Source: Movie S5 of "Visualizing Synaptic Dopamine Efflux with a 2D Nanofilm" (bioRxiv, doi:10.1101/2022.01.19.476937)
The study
The authors grow rat primary midbrain dopamine neurons, together with cortical neurons, on DopaFilm, a glass surface coated with carbon-nanotube sensors whose near-infrared fluorescence rises when dopamine reaches them. They use it to look for dopamine outside axons and dendrites.

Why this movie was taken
It is the example of a dendritic process imaged without a stimulus; another movie shows light-evoked activity. The green structure is the TH-GFP image marking a putative dopamine neuron; TH-GFP is normally photographed before activity imaging, so it is probably a still overlay. The other colours appear to be the DopaFilm signal (change in fluorescence over baseline, ΔF/F), apparently from dark blue (low) through purple and orange to yellow-white (high); no colour scale is given. The sensor lies under and around the cells, not inside them. Widefield, 40x objective, room temperature, single panel. The printed clock runs from 0.00 to 59.62 s; scale bar 10 µm. No drug is mentioned for this movie.

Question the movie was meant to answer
Does the DopaFilm signal change without stimulation, and if so, when, where and how far relative to the green process?

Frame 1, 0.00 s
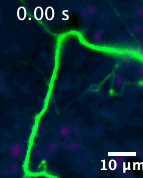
A dendrite of a putative dopamine neuron, marked by TH-GFP, crosses the field as a thick, smooth, sharply bending shaft. Much thinner processes run nearby, some with small swellings; they could be fine dendritic branches or axons, and GFP alone cannot say which. From other work, midbrain dopamine neurons make dopamine with tyrosine hydroxylase, load it into vesicles through VMAT2, and release it from dendrites as well as axons, by calcium-dependent exocytosis. Many also fire spontaneously, so release needs no external stimulus. Once outside, dopamine spreads by diffusion, acts on receptors including D2 autoreceptors, and is cleared partly by the transporter DAT. The DopaFilm beneath the cells reports the dopamine that reaches it, so the experiment asks whether this unstimulated dendrite releases any, and how far it travels.

At the start the neuron appears to be at rest: DopaFilm is near baseline along nearly the whole shaft, with no bright focus or halo beside it. The faint, micrometre-scale patches of raised signal are scattered, many well away from the dendrite, and are probably sensor noise or uneven baseline, though weak release from unlabelled fibres cannot be excluded. The GFP is probably a still image, so it shows where the dendrite lies, not its activity.

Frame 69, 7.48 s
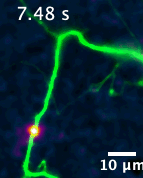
The unstimulated neuron now appears to release dopamine, in brief local bursts at different points along and beside the dendrite. DopaFilm first flares at the upper bend by 1.21 s and is mostly faded by 2.53 s. Three distant sites then light in successive frames: the thick end at 3.63 s, a spot beside the upper shaft about 13 µm from the bend at 3.74 s, and a saturated focus about 4 µm beside the lower shaft at 3.85 s. A weaker, patchy rise around the bend and thick segment follows by 4.95 s, the lower-shaft kink joins at 5.39 s, and all are largely gone by 6.27 s. By 7.48 s a new site on the lower shaft is active, with a core under 3 µm across and a faint halo several micrometres wide.

The dark gaps between sites argue against one wave of dopamine travelling along the dendrite, and 50 µm in 0.2 s is too far for diffusion to link them. Local calcium-triggered vesicle fusion is more likely, and the near-coincident starts could reflect a shared spike burst. Diffusion and probably DAT uptake end each signal. The upper-shaft spot lies near a fine process, which could be its source; the focus beside the lower shaft has no labelled source and appears while that shaft is dark, so an unlabelled fibre may release there.

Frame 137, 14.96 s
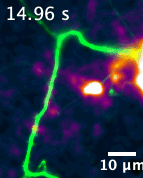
The dendrite keeps releasing dopamine in separate episodes, and some sites are used again. By 8.69 s, DopaFilm around the lower-shaft site has brightened in a patchy field over 20 µm across, as expected if dopamine diffuses outward. A separate peak 10 µm from the shaft has no obvious labelled source, so uneven sensor response or an unlabelled fibre could contribute. The thick segment is active too, and both fade markedly by 10.01 s. The bend flares almost alone from 10.67 s. As it fades, the upper-shaft site of 3.74 s flashes again at 12.65 s and the lower-shaft site of 7.48 s at 14.08 s, each confined to a few micrometres.

From 14.74 s the strongest episode so far lights two places on fine labelled processes about 17 µm apart, an ending and a swelling at the field edge; both are saturated in the same frame, at 14.85 s. The thick end brightens a frame or two later and more weakly, so it may receive dopamine from the edge swelling or add release of its own. The same-frame onset suggests shared drive, perhaps spikes in one fine arbor, whereas the solitary flares at the bend, upper shaft and lower shaft suggest local control. The lower shaft is only fading from its own earlier flare.

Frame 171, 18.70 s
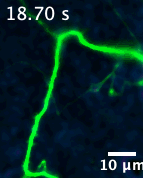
The neuron has stopped its strongest release episode, and the dopamine is being cleared. By 15.62 s signal from the field-edge swelling covers the thick end and reaches along the shaft toward the bend while the cores at the edge and at the fine-process ending shrink, as expected if dopamine spreads and thins. The thick end falls steeply by 16.83 s. The fine-process ending stays brightest, shrinking in place and lingering to 18.04 s before nearing baseline at 18.70 s. This ending of a labelled fine process is therefore likely a release site, perhaps with a larger initial load or some continued release. Diffusion and probably DAT drive the decline, though sensor unbinding may slow its apparent rate.

By 16.83 s a weaker rise has appeared about 5 µm outside the lower shaft, with no labelled process there, and it fades over the next two seconds; an unlabelled fibre or a source beyond the field could explain it. The scattered patches also fade, so some at 14.96 s may have been dilute dopamine rather than noise.

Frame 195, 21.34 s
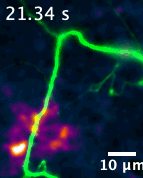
Two stretches of the dendrite release dopamine in succession, about 40 µm apart. The thick segment goes first: DopaFilm rises from 18.92 s, peaks at 19.47–19.58 s in a core about 6 µm across on the shaft itself, falls sharply by 20.02 s, then lingers past 20.90 s. This peak is a release site of the shaft, clear of the edge swelling that led the previous episode. The fine-process ending barely responds, so these two sites are not always recruited together.

The lower shaft stays quiet until a compact focus appears at its kink at 20.90 s. The bend and upper shaft between the two sites stay near baseline, and a spike would reach both within milliseconds, so local calcium signals or probabilistic vesicle fusion probably set the timing.

By 21.34 s the kink weakens as signal spreads over about 25 µm, plausibly by diffusion. From 21.12 s a brighter focus stands 4 µm beside the shaft, where one lit at 3.85 s with the shaft dark. Diffusion from the kink alone would not produce it; a second release site, perhaps an unlabelled fibre, is the likelier source, with uneven sensor response possible.

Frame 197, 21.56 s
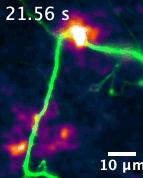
The bend of the dendrite, silent moments ago, suddenly releases a large amount of dopamine while the lower-shaft episode is being cleared. DopaFilm at the bend jumps from baseline to a core about 4 by 7 µm within one 0.11 s frame, the abrupt onset expected of vesicle exocytosis. By 21.56 s the core has widened along the shaft and its halo spans roughly 16 µm, a spread that free diffusion could produce in this time. The core saturates the display, so continued release cannot be separated from spread. Faint patches beyond the halo may be dilute dopamine.

The bend was also active at 1.21, 4.95 and 11.22 s, so it is probably a recurrent release site. It lies between the thick segment and kink but fires after both, and the shaft toward the kink stays dark, which argues against a wave moving along the dendrite. Meanwhile the focus beside the lower shaft dims markedly, consistent with diffusion and probably DAT uptake.

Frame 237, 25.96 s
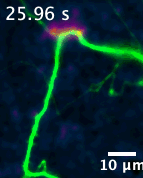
The bend sustains the largest release episode so far through renewed bursts, then shuts down. Its first saturated core has nearly gone by 22.00 s, then grows more than fourfold within one frame at 22.22 s, to about 70 µm²; it shrinks and grows again to about 80 µm² by 22.88 s. Shrinkage followed by regrowth needs fresh release, not spread of the first burst. At 22.33 s DopaFilm rises more than 20 µm away, and a separate focus on the upper shaft, about 15 µm from the bend beyond a dimmer gap, suggests another release site or a sensor hot spot.

By 22.99 s the core has extended to the corner of the bend, where a fine process meets the shaft, while the thick-segment side dims. The corner stays saturated until about 25.2 s, long after most of the distant halo has faded, so vesicles probably kept fusing there; local DAT saturation or slow sensor unbinding could also prolong it. Meanwhile the kink flares weakly at 24.53 s and fades within half a second, a brief renewal on the lower shaft. By 25.96 s only a weak ridge remains along the bend, suggesting release has largely stopped and clearance dominates, and the lower-shaft foci are nearly at baseline.

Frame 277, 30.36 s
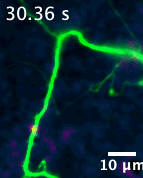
The bend finishes clearing its dopamine, then the dendrite releases again at the thick segment and next on the lower shaft. DopaFilm at the bend falls nearly to baseline by 28.16 s. The thick segment flares from 28.27 s, with a saturated core about 5 by 4 µm at 28.38 s and a halo reaching the field edge; it is falling by 28.71 s and leaves a trace by 30.36 s. This quick fall makes slow sensor unbinding a less likely reason for the bend's long plateau, and favours prolonged release there. A weak spot on the upper shaft at 28.49 s marks the place that lit at 3.74 and 12.65 s.

At 29.04 s a compact saturated focus appears within one frame on the lower shaft, about 4 µm beyond the kink, at the site active at 7.48 and 14.08 s. Its core dims by 30.36 s while weak patches persist up to about 12 µm away, plausibly dilute dopamine or uneven sensor response.

The thick segment also preceded the lower shaft at 19–21 s, but two repeats cannot show coupling. The bend does not flare strongly between them, again arguing against a travelling wave and for locally controlled vesicle fusion.

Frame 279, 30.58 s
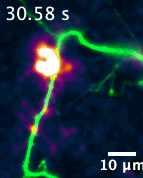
The dendrite releases dopamine on its upper shaft, a stretch quiet at 30.36 s, in one of the largest bursts so far. DopaFilm shows a small focus beside the shaft at 30.47 s, where weaker flashes came at 3.74, 12.65 and 28.49 s; by 30.58 s a saturated core is about 8 by 10 µm, with a halo over 20 µm long. Diffusion could carry dopamine that far in 0.11 s, but spreading cannot turn a dim spot into a larger, brighter one, so most release must have followed the first signal, probably as many vesicles or several sites. The core lies mainly to one side, where a faint fine process meets the shaft, so that process may contribute. Its notch and the separate spot across the shaft could reflect uneven sensor response.

The kink and the focus beyond it brighten by 30.47 s, before the large plume forms, so its dopamine did not cause them. Near-simultaneous onset suggests shared drive, perhaps spikes or dendritic calcium entry, though coincidence remains possible.

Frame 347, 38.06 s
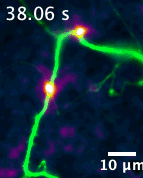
The dendrite spreads its release over several sites, falls nearly silent, then restarts at two separate points. While the upper-shaft plume is still saturated, DopaFilm rises at the bend from 30.69 s and at the lower-shaft site by 30.91 s, both brighter than the gaps between, so spread from the plume alone is unlikely and a shared drive is plausible. By 31.79 s the plume has collapsed, and a dim rise across much of the field suggests pooled, dilute dopamine. At 32.34 s a compact core beside the upper shaft brightens again within one frame and stays bright to about 33.3 s as the lower shaft fades, indicating renewed release. The notch and the spot across the shaft persist in place, strengthening the case for uneven sensor response.

By 35.53 s diffusion and probably DAT uptake have cleared most of the signal. A flare at the field edge, off the labelled shaft, may come from an unlabelled fibre.

A mid-shaft focus bursts at 36.41 s, fades to a trace by 37.73 s, then bursts again in place at 37.84 s, so it fused vesicles in two separate rounds. The outer bend flares too by 38.06 s, with quiet shaft between them, again favouring local control.

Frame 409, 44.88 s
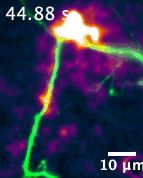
The bend makes two large releases of dopamine, clearing the first before the second begins, so it evidently still has dopamine to release. By 39.16 s the small flare has grown into a saturated core about 13 µm across while the mid-shaft focus nearly vanishes. The core shrinks to a ridge along the bend by 41.47 s and a trace by 42.57 s, as expected if release stops and diffusion and probably DAT take over.

At 43.78 s only a spot beside the upper shaft is active. By 44.88 s the bend has a saturated core about 17 µm wide, with DopaFilm raised more than 20 µm away. A separate peak returns on the mid-shaft, about 4 µm farther along than before, beyond a dimmer stretch, suggesting a second source, perhaps recruited by shared spikes. The thick-segment rise could be spread or added release.

A notch beside the bend persists through both plumes, and distant patches reappear in place, so uneven sensor response probably shapes both.

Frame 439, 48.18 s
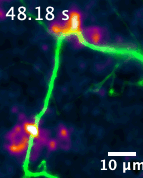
The lower shaft now releases dopamine in repeated pulses from one spot, while the bend prolongs its own release before shutting down. At the site beyond the kink that was active at 7.48, 14.08 and 29.04 s, DopaFilm forms a saturated core about 5 µm across by 45.43 s. The core dims by 46.53 s, then recovers by 46.86 s and again at 48.18 s with a dip between, so this site probably fuses vesicles repeatedly and clears quickly.

Around it, patches up to about 11 µm away brighten within one to three frames, some plausibly by outward diffusion onto uneven sensor. The focus 4 µm beside the shaft also jumps by 45.65 s; because it lit at 3.85 s with the shaft dark, it is more likely a separate release site than a sensor hot spot alone.

The bend's core shrinks until 46.42 s, then grows more than fourfold in one frame at 46.53 s, evidence of renewed release, and has lost saturation by 47.96 s. The thick end flares briefly from 45.65 s. Pacemaker firing could drive such pulses, but the bend regrows as the lower site dims and keeps fading as that site recovers, so local calcium or release probability probably sets which site responds.

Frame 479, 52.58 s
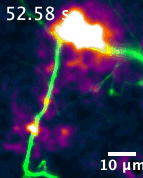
Release sites fire one after another, leaving the bend silent for two seconds before its next large release. The fine-process ending and the swelling at the field edge saturate DopaFilm together at 48.40 s, in one frame as at 14.85 s, while the thick end rises less and a frame later; they clear by about 50.4 s. This repeat pairing suggests the two share a drive, perhaps spikes in one fine arbor. At 49.72 s the lower shaft strengthens as a larger saturated core about 9 by 7 µm jumps up beside it in one frame, its centre about 4 µm from the shaft. It outshines and outlasts the on-shaft growth, so a separate source, perhaps an unlabelled fibre, is likely. By 50.38 s the bend is at baseline.

A compact upper-shaft burst at 51.15 s is mostly cleared within 0.7 s, probably by diffusion and DAT.

The lower site recovers from 51.92 s and a mid-shaft focus appears at 52.25 s, both before the bend ignites at 52.36 s, so dopamine from the bend did not cause them. By 52.58 s the bend has a saturated core about 17 µm across, with signal reaching some 20 µm beyond it. Shared spikes could recruit the three together, while local release probability sets how much each releases.

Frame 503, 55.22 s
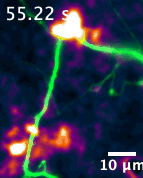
The dendrite now releases in repeated pulses at the bend and lower shaft, about 40 µm apart. DopaFilm falls at both to a low at 53.68 s, and both recover by 53.90 s; the bend's saturated core then nearly doubles in one frame, to about 106 µm² at 54.12 s, while much of the shaft between stays darker. This matching dip and recovery favours shared drive, perhaps spike bursts, more than my earlier emphasis on local control did, though it is a single repeat. By 55.22 s they diverge: the bend keeps shrinking as release around the lower shaft grows, so local calcium or release probability probably still sets the output.

The bend's signal contracts toward the corner where the fine process joins, as at 22.99–25.19 s. The corner is not constantly active, however: it loses saturation from 53.57 to 53.79 s while the apex keeps it, then refills at 53.90 s. Both are probably release sites that fuse vesicles in pulses.

The focus 4 µm beside the lower shaft reappears at 53.79 s, dims by 54.78 s and then outgrows the on-shaft core, supporting a separate source, perhaps an unlabelled fibre. Patches about 12 µm away across the shaft also peak; dilute dopamine on uneven sensor or further sources could explain them.

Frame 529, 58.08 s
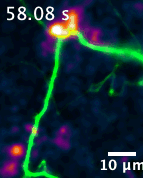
The bend renews its large dopamine release, then contracts to its corner. By 55.66 s its saturated DopaFilm core has doubled in area to about 90 µm², and a bright pocket appears beside the upper shaft just below the corner. Spots on the upper shaft jump in the same frame and one farther along by 55.77 s, and all then fade together. Uneven sensor response or added release, near where earlier upper-shaft bursts arose, explains this better than slow spread from the pocket.

The lower shaft dims as the bend regrows. The focus beside it recovers from 56.65 s and the on-shaft site by 57.09 s while the bend shrinks. This opposite timing weakens the case I made for shared drive from the previous dip and recovery. Yet both regions fall sharply by 58.08 s, so a pause in spiking, perhaps helped by D2 autoreceptors, remains possible. A curved streak at the far field edge, with no labelled process, also brightens around 56.8 s and may be an unlabelled fibre.

Clearance by diffusion and probably DAT now outpaces release. Only a spot about 3.5 µm across stays saturated, at the corner where the fine process joins, supporting this as a preferred release site.

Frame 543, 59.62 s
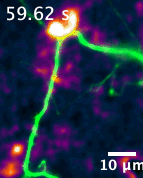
The dendrite ends the recording still releasing dopamine. The upper shaft, dark at 58.08 s, has a saturated DopaFilm core at 58.19 s, which by 58.30 s is about 7 by 3 µm and roughly 16 µm from the bend's corner. It lies at or just beyond the spot that flared at 51.15 s, so this looks like another use of a recurrent site. The bend's core widens too, but the dimmer shaft between argues for a separate source, perhaps recruited by the same spikes. The upper-shaft core loses saturation within about 0.3 s, as expected if diffusion and probably DAT clear a brief burst; weak patches linger in place, suggesting dilute dopamine on uneven sensor.

The bend contracts toward its corner, then regrows along its curve by 59.62 s, indicating renewed release there.

The focus 4 µm beside the lower shaft jumps by 58.85 s without a comparable rise on the shaft, strengthening the case for its own source, perhaps an unlabelled fibre. A neighbouring focus about 9 µm away follows by 59.40 s. Without stimulation, then, release recurs at a set of scattered sites, with halos reaching over 20 µm in the largest bursts.

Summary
Midbrain dopamine neurons are known to package dopamine through VMAT2 and release it from dendrites as well as axons by calcium-dependent exocytosis. Here a TH-GFP dendrite, quiet at 0.00 s, was the setting for recurring unstimulated dopamine efflux. DopaFilm first flared at the bend by 1.21 s, then at the thick end, upper shaft and a spot beside the lower shaft (3.63–3.85 s), and on the lower shaft (7.48 s). A fine-process ending and a swelling at the field edge fired together at 14.85 s. The thick segment (19.58 s), lower-shaft kink (20.90–21.34 s) and bend (21.45–25.2 s, in renewed bursts) then rose in turn. The upper shaft produced a large plume at 30.58 s that had collapsed by 31.79 s. The bend released heavily again around 39, 45, 52–54 and 55.7 s, and was active at the end (59.62 s), while the lower shaft pulsed repeatedly from 45 s, so activity was densest after 44 s. Signals often rose within one or a few frames and faded over about a second or longer, as expected of vesicle fusion followed by diffusion and probably DAT uptake. Quiet gaps between sites argue against a travelling wave. Spikes may recruit several sites together, while local calcium or release probability probably decides which respond.

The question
Yes, DopaFilm changes without stimulation, repeatedly from about 1 s to the end. Most of the strongest rises lie on or beside the green dendrite: bend (22.33, 44.88, 52.58 s), upper shaft (30.58 s) and lower shaft (45.43, 49.72 s), with another on fine labelled processes (14.96 s), against a near-baseline start (0.00 s). Compact foci are a few micrometres across, and the largest halos (22.33, 44.88, 52.58 s) reach about 20 µm or more. The movie answers whether, when and where clearly, but source and true reach only partly. Some foci have no labelled process, the display saturates without a scale, sensor response looks uneven, and no drug tests whether spikes, calcium or vesicles are required.

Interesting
1. A few sites are reused: the bend, the lower shaft beyond the kink (7.48, 14.08, 29.04 s, then from 45.43 s) and the upper shaft (3.74, 12.65, 30.58, 51.15, 58.19 s). The bend often contracts to the corner where a fine process joins (22.99–25.19, 57–58 s). Release machinery may cluster there, in the dendrite or the fine process. The recurrence is clear, the cause uncertain. In mouse midbrain slices, spontaneous somatodendritic release persists without RIM although stimulated release does not (PMC6754207), so RIM need not mark these sites. Staining for Bassoon, RIM and VMAT2, with MAP2 to identify dendrites, would test this.

2. A focus 4 µm beside the lower shaft lights while the shaft is dark (3.85 s) or barely changing (58.85 s), and with it at other times (49.72 s). An unlabelled dopaminergic fibre could be releasing there. I am fairly confident of a separate source, but a sensor hot spot remains possible. TH staining afterwards, and uniform dopamine application to map sensor response, would separate these.

3. The fine-process ending and edge swelling saturate in the same frame both times (14.85, 48.40 s), as if one arbor drives them. The bend and lower shaft, by contrast, sometimes recover together (53.90 s) and sometimes oppose each other (55.66–57.09 s), and over the whole movie their onsets show no more coincidence than chance. Coupling may therefore be strong within a branch and weak between distant sites, though few repeats keep confidence low. Simultaneous dendritic calcium imaging and somatic recording, with TTX, sulpiride or a DAT blocker, would test spikes, D2 feedback and uptake.

